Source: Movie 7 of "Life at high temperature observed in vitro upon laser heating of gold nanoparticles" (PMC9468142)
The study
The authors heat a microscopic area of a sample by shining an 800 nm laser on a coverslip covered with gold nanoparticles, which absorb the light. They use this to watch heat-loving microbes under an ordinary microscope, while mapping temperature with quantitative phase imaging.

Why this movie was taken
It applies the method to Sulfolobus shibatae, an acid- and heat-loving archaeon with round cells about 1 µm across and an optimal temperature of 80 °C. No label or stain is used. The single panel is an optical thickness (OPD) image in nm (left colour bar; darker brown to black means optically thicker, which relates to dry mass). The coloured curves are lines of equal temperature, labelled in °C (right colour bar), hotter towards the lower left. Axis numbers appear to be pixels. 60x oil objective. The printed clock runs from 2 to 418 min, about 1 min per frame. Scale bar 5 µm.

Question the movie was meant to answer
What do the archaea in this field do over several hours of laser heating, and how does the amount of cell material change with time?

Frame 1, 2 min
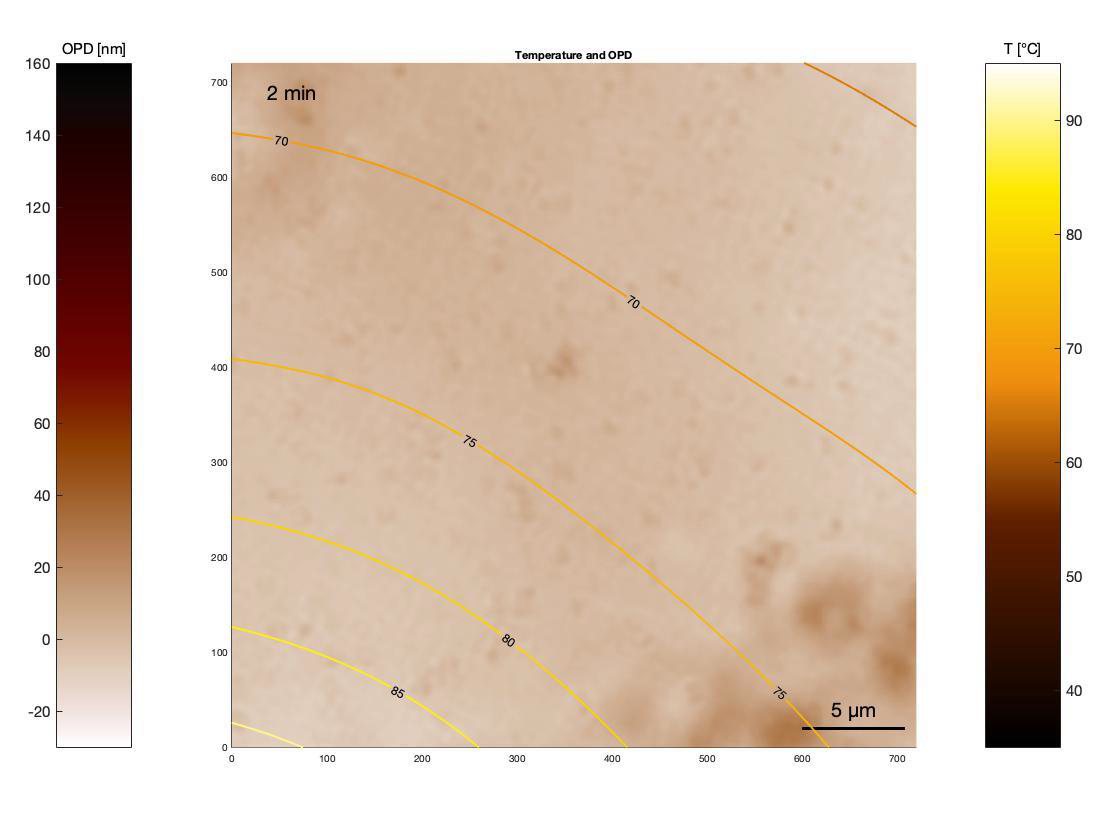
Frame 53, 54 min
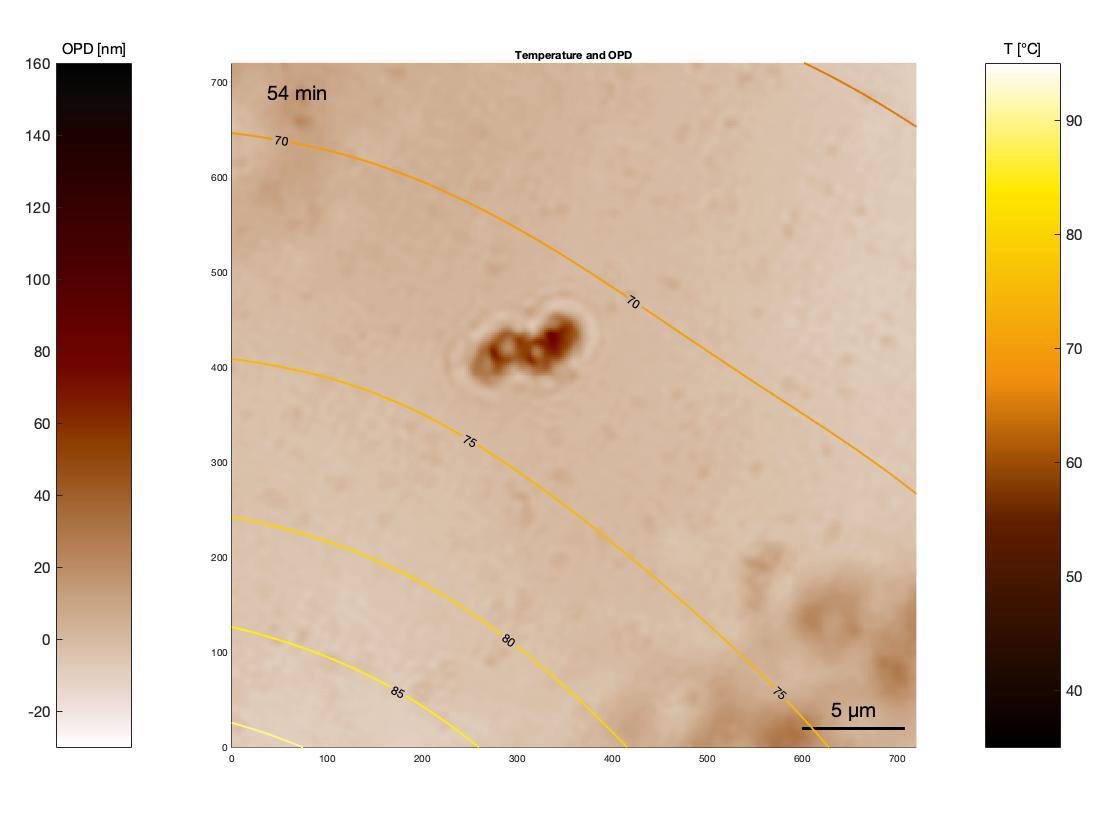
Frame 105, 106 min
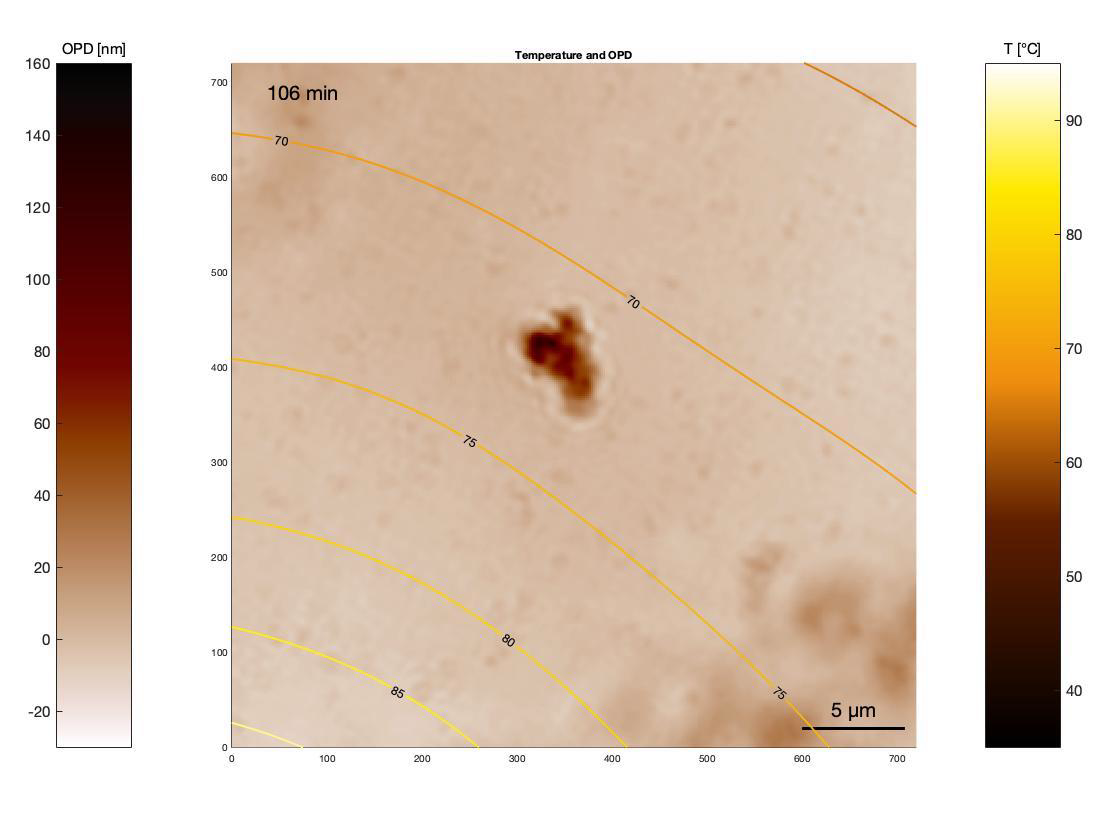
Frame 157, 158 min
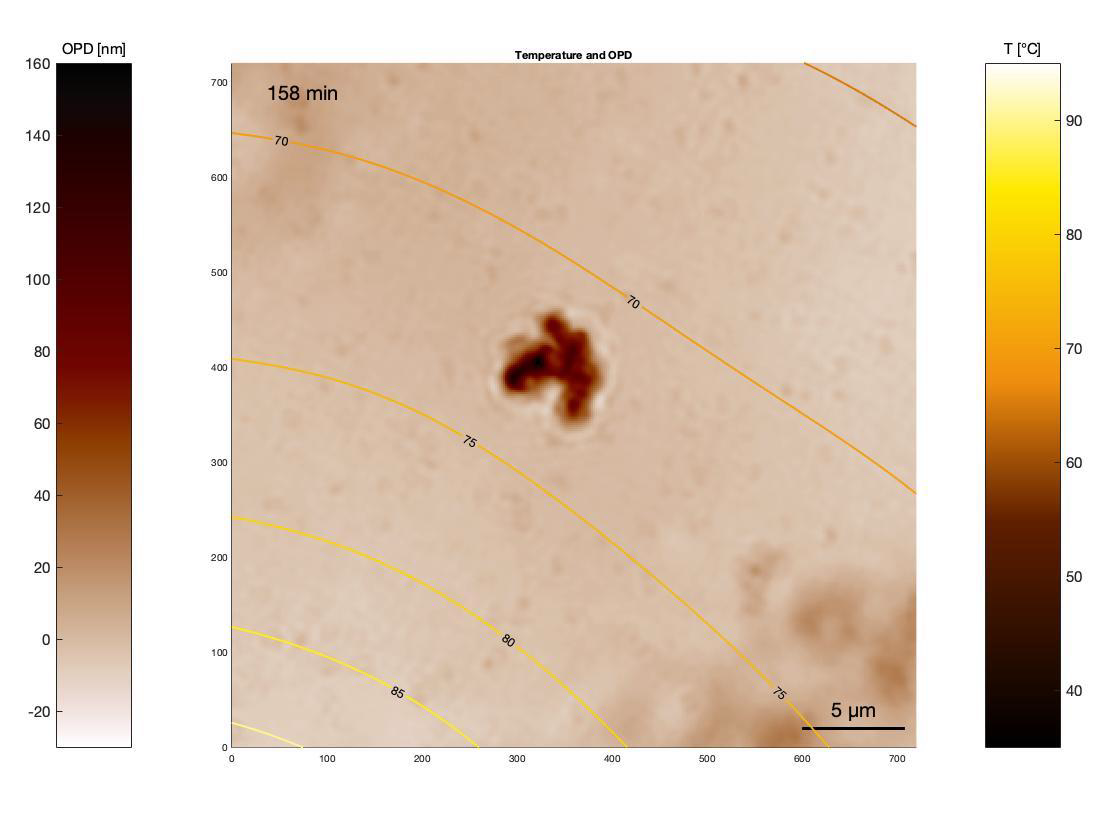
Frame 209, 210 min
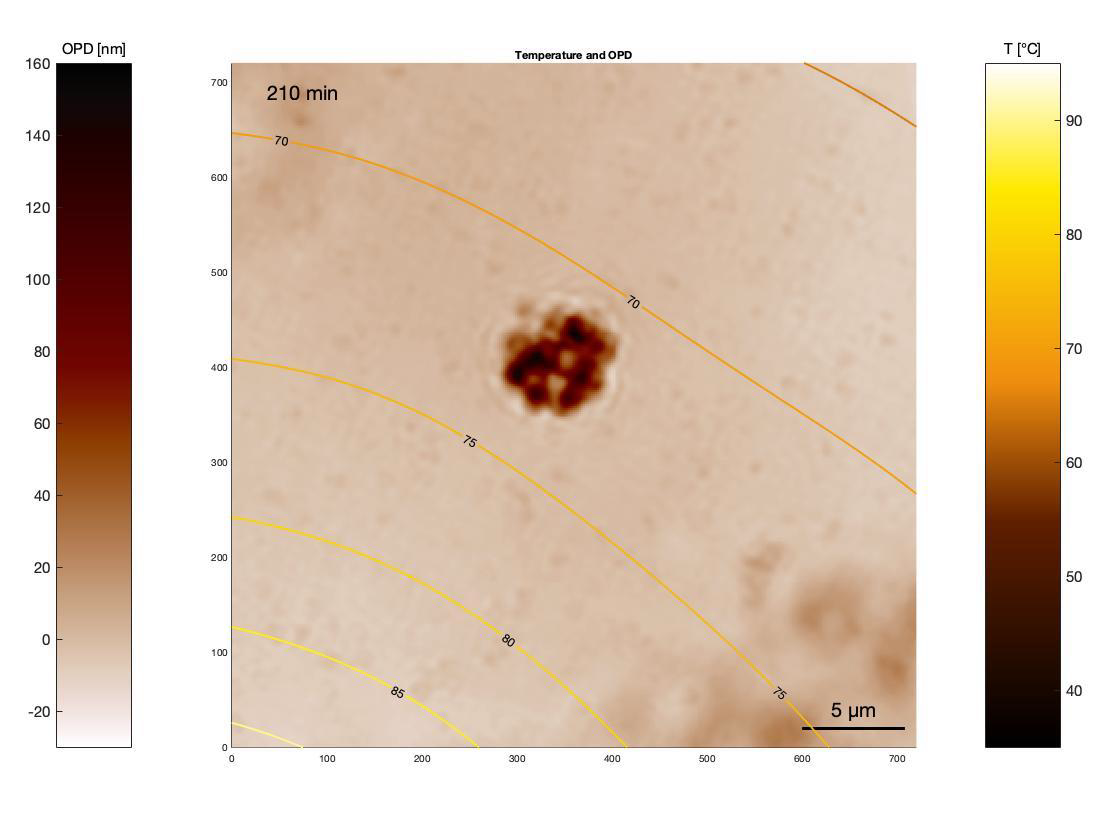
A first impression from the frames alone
Attached material doubles in about 35-40 min, several times faster than related cultures. The notes measure smooth doubling without landing-sized steps at 13-47 min and again at 58-106 min. Sulfolobus acidocaldarius in culture is reported at 3.7-8 h (PMC12016520, cited in the notes). The same apparent doubling recurs in later groups, so it is not one odd cluster. Inference: growth may be truly fast on the heated surface, small recruits may join unseen, cells may settle into focus, extracellular material may be deposited, or the colour-to-thickness reading may be non-linear. The gap is large enough to matter either for the biology or for using optical thickness as a growth measure.

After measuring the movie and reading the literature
Heated archaea gain mass unusually fast, then slow
In one movie, 4 of the 5 whole cell groups measured at 68-81 °C doubled their optically measured mass in about 30-55 minutes at first, much faster than cultures of a related archaeon, but the main cluster later slowed and one lone cell at 81 °C did not grow; whether this is true growth of this species was not tested.

First, what is missing: there are no killed cells, no bulk culture of this strain, no species check and no raw time stamps, and there is one S. shibatae movie. The cause of the rise is therefore untested.

The rise itself is in the pixels. Sulfolobus relatives are slow; S. acidocaldarius needs about 7 h at 70 °C and under 4 h at 80 °C to double in flasks. Here an attached cluster at about 72 °C goes from 173 to 354 units of summed optical thickness between frames 13 and 46, and, after about a third of it leaves, from 256 to 515 between frames 57 and 105. Doubling takes 33-36 min in the first stretch and 47-55 min in the second, and depends on the mask (19-35 and 34-48 min across thresholds). The stated 35-40 min suits only the first. It is not a steady rate: the local doubling time stretches from 28 min to about two hours. Nor is it strictly linear: the slope varies from 1.6 to 8.5 per minute later on, and the second stretch fits an exponential slightly better.

Of five whole objects measured, four gain, with early doubling times of about 30-55 min at 68-76 °C. One window on the right object slows to 87-102 min. The fifth, a lone cell at about 81 °C, near the stated optimum, stays flat for 72 min. It may be dead; one cell cannot establish a temperature effect.

Simple artefacts do poorly. When groups fall open, peak thickness drops by 11-42% while the sum changes by 0-7% in four events. Bare ground and debris wander without growing. Applied to the Geobacillus movie, the same colour reading holds spores within about 15% and finds outgrowth doubling in 16-35 min, around the published value.

The source paper already plots this cluster; both doublings can be read from Fig. 7b. It discusses linear growth and crowding but, in the passages read, gives no doubling time or culture comparison. The mismatch, the other groups and the flat cell were not found in print.

Growth of living cells on the printed clock is the best account (about 0.6). Pale cells coming into focus, unseen capture, deposits on live cells, a wrong clock, or a faster contaminant remain possible. Crowding as the reason for slowing is the authors' hypothesis, unproven here. Sequencing the culture, checking raw time stamps, and running the strain in a flask and heat-killed under the laser would decide.

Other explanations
Probabilities are rough; 5 and 6 partly overlap the growth reading.
1. Non-linear colour-to-thickness reading: about 0.03. Against: sums conserved in 4 openings (one lost 7%); authors' own curve shows the same ramp.
2. Settling or coming into focus: about 0.08 as main cause. For: arrivals are often pale with halos, and the strong threshold dependence (19-35 min) shows that pale material crosses the threshold. Against: box sums including halos rise too (36 and 55 min).
3. Unseen recruits: about 0.08 for most of the rise. For: visible arrivals after frame 300 and a step near 150. Against: smooth gain in separate small objects. Capture of sub-resolution matter is not excluded.
4. Deposited material on cells: about 0.08. Against: bare ground, debris and the 81 °C cell do not gain; a deposit specific to live cells or to cooler places is not excluded.
5. Printed clock wrong several-fold: about 0.08. Fig. 7b matches the movie clock after about a 10-min offset, but both could share one error.
6. Fast contaminant rather than S. shibatae: about 0.10. For: rate resembles the laboratory's Geobacillus (about 30-45 min near optimum, Fig. S8); gain at 68-76 but not 81 °C; leftover spores on coverslips are mentioned. Against: coccoid look, unlike long rods in Movie 6; Geobacillus did not grow at 70 °C in Fig. S8; 182-medium preculture at 75 °C.

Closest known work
Nearest: PMC9468142 (source, opened): same cluster and mass curve, read as linear growth. Left as new: the stated doubling times, their mismatch with relatives, the gain in three other whole groups, and the flat 81 °C cell.
PMC12016520 (opened): S. acidocaldarius flasks, 8.03, 7.07, 4.38, 3.73 h at 65, 70, 75, 80 °C; a relative, bulk OD, several-fold slower.
PMC8383144 (opened): S. acidocaldarius imaged at 75 °C; 86 divisions, cytokinesis about 116 s, surface clusters; no mass growth rate in passages read.
PMC7372223 (opened): live division of S. acidocaldarius; no comparable generation time in passages read.
No bulk doubling time of S. shibatae was found (titles and openings only), so the comparison is with a relative.

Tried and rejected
Colour non-linearity. Drifting background. Repeated frames: none. Tracking failed for the left pair (zeros), replaced by fixed boxes. Top pair dropped from the count because the panel edge cuts it. Right-object fit 321-349 (47-53 min) includes the departure at 349 and is discarded. The 81 °C box trace has a passing object near frame 413, so tracking values are used. Strict linearity rejected: later slopes range from 1.6 to 8.5 and the second stretch slightly prefers an exponential. Absolute mass (inference): scaled by Fig. 7b the 81 °C cell carries about 0.8 pg within a 1.15 µm half-height width, too dense for a 1-µm sphere; objects may extend upward or absolute OPD may be inflated. A constant factor would not change doubling time.

